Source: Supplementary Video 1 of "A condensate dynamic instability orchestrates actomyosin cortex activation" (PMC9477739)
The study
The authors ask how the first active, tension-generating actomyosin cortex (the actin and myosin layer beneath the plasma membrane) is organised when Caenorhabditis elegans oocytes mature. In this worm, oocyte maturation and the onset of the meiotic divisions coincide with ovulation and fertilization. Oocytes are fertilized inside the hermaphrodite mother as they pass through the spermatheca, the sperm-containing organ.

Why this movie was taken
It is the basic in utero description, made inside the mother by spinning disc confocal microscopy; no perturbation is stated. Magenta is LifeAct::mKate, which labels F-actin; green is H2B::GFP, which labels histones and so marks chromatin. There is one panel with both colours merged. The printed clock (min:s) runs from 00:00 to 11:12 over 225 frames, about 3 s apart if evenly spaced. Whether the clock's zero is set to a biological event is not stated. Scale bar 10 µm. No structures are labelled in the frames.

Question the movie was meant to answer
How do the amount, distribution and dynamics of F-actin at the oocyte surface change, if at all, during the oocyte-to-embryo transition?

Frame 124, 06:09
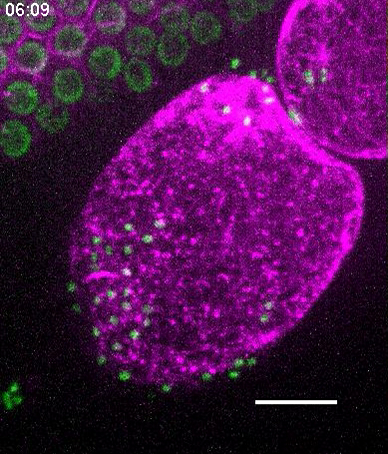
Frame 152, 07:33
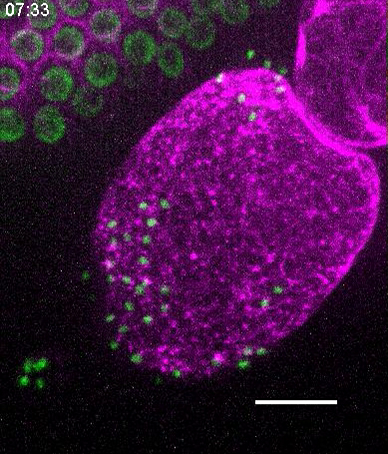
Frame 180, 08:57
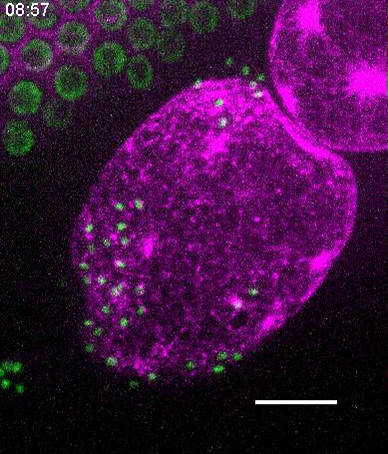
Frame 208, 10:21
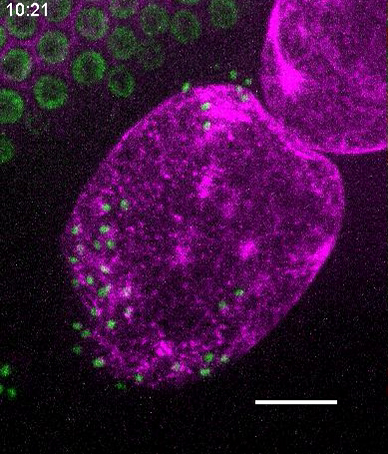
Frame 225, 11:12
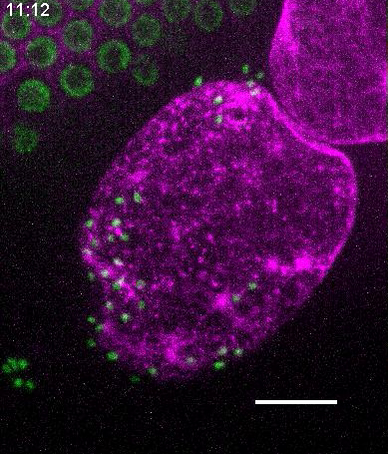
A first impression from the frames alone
One sperm-sized H2B spot drifts past neighbours that hold their arrangement, a candidate for the entered or entering sperm. My notes said the front sperm keep their arrangement. The close-ups show an exception. Most front spots hold position relative to each other from 05:24 to 11:12. The line joining one inner pair is steady from 04:27 to about 05:45, then swings smoothly by roughly 60-70 degrees, fastest between about 06:09 and 08:00. This comes mainly from the inner spot moving about 3-4 µm relative to the others (estimated by eye from the contact sheets). If most sperm are fixed to the spermathecal wall, a spot moving independently could be carried by the oocyte cortex, already inside it, or a sperm crawling on it. F-actin clumps lie next to this spot at about 06:03-06:09, 08:57 and 10:33-10:51. Fertilization is never resolved in the notes, so this is the best candidate to follow. Local stretching of the wall is the main alternative.

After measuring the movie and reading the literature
Drifting sperm spot lies outside the egg, ordinary
One sperm nucleus beside a newly ovulated worm egg really does slide about 3 µm past its neighbours, but three sperm elsewhere shift by a similar amount at the same time and it was earlier seen in the gap beside the egg, so it is probably not the sperm that fertilized it.

Whether this sperm is inside the egg cannot be settled here: there is no membrane label, only 1.5 µm of depth, and sperm entry is never seen. What follows is what the pixels allow.

When a worm oocyte enters the spermatheca it pushes into a crowd of sperm. One fuses; the rest stay outside. The first reader saw one sperm nucleus slide past fixed companions and proposed it as the entered sperm.

The motion is real. The line between the inner pair turns 71° and the inner spot moves 3.2 µm relative to the other front spots, against 0.04 µm of jitter. Among seven reliably tracked front spots it is the only outlier, so locally the reader was right.

Across the oocyte it is not special. It ranks 4th or 7th of 36 spots, depending on the reference. Three spots 17-24 µm away shift 2.1-3.0 µm with shared timing: its velocity correlations with them, 0.39-0.64, are reached by at most 3.1% of 356 distant control pairs. The result is mixed, though: with local references the spot heads down-left and the others up-left, no affine shear absorbs it, and a test of simple rolling failed. Shared timing is seen; a shared mechanism is not.

Its history is more telling. Traced back, at 04:06-04:15 it sits within 0.12-0.37 µm of the dark LifeAct cleft between oocyte and embryo in four of four frames. In three of four the cleft is deeper than any dip at control positions; in frame 86 it is not. The spot is always slightly on the oocyte side, and at frame 82 by 0.74-0.86 µm, so a sperm just beneath the rim membrane remains possible. It then slides 2.3 µm in 12 s onto the imaged face. Two neighbours lie beside the same cleft.

Sperm first overlap the oocyte at 02:12. A sperm outside at 04:15 would be an unlikely fertilizer; that step is inference. LifeAct at the spot is ordinary, 1.10 against a range of 1.04-1.45, and LifeAct flow could not separate cortex-carried from wall-carried motion.

The source passages searched, Fig. 1 and Extended Data Fig. 1 do not treat individual sperm. The nearest paper opened identifies the entering sperm with an oocyte-membrane label and 18 planes. The one other video opened has no sperm.

Conclusion: one real displacement in one movie, probably (about 80%) of an external sperm; entered sperm about 8%; cause untested. A z-stack with an oocyte-membrane label would settle it.

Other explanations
1. Entered or entering sperm in the cortex (about 8%). For: only outlier of 7 front spots; lies slightly on the oocyte side of the cleft; moves in its own direction. Against: cleft position in frames 83-86; three other sperm shift synchronously, while one sperm normally fertilizes one egg; LifeAct ratio 1.10 and green 177 to 145, both within the range of other sperm.
2. Sperm crawling on oocyte or wall (about 25%). For: 2.3 µm slide in 12 s, own direction, poor affine fit. Against: decelerating motion, synchronous with distant spots. Cannot be tested without a wall label.
3. Carried by the oocyte cortex from outside (about 15%). LifeAct flow under h is -2.6 µm in x against -3.7 µm for the spot in frames 149-179, correlation 0.74; other spots give 0.48-0.78, so the test does not discriminate.
4. Tracking swap or noise (below 3%): excluded by margins and direct views.
Movers in 2, 3 and passive deformation concern the same external sperm, so they overlap with the main explanation.

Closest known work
Nearest: PMC7900825 (opened). Same: labelled sperm nuclei around the oocyte in the spermatheca, live. Differs: oocyte-membrane label and 18 planes at 2 s identify the entering sperm by a membrane gap; motion of other sperm not measured in what I read.
PMC11288632 (passages and one section): seven sperm-egg fusions imaged and sperm contents tracked in the zygote; movement is limited in metaphase I and rises at anaphase. Differs: markers inside the zygote.
PMC10817901 (passages): second sperm entry within 12 s in marc-3 and about 200 s in egg-3 mutants; zygotes leave the spermatheca within 5 min of fertilization. Differs: no tracking of outside sperm.
PMC10655868 (search result only): calcium reporter for fertilization.
Left as new: only the measured 2-3 µm creep of a few sperm in one movie; my searches found no paper measuring it, and it is expected of loosely held cells in a deforming tissue.

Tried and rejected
Rigid and affine leave-one-out fits of the front cluster do not absorb h. Pure rolling: no relation of leftward shift to distance from outline (rho 0.13, p 0.44; total displacement rho 0.37, p 0.03; mask imperfect). Raw time-course correlations of 0.95-0.99 were set aside because any monotone drifts correlate; replaced by local-reference velocity correlations against 356 control pairs. LifeAct flow not discriminating: it underestimates bulk motion even at some other spots. First cleft profile had no control; repeated with controls. First flow script failed on a library argument, and the front-spot brightness loop failed on missing values; both redone in a check. One indexing failure was redone in a check.

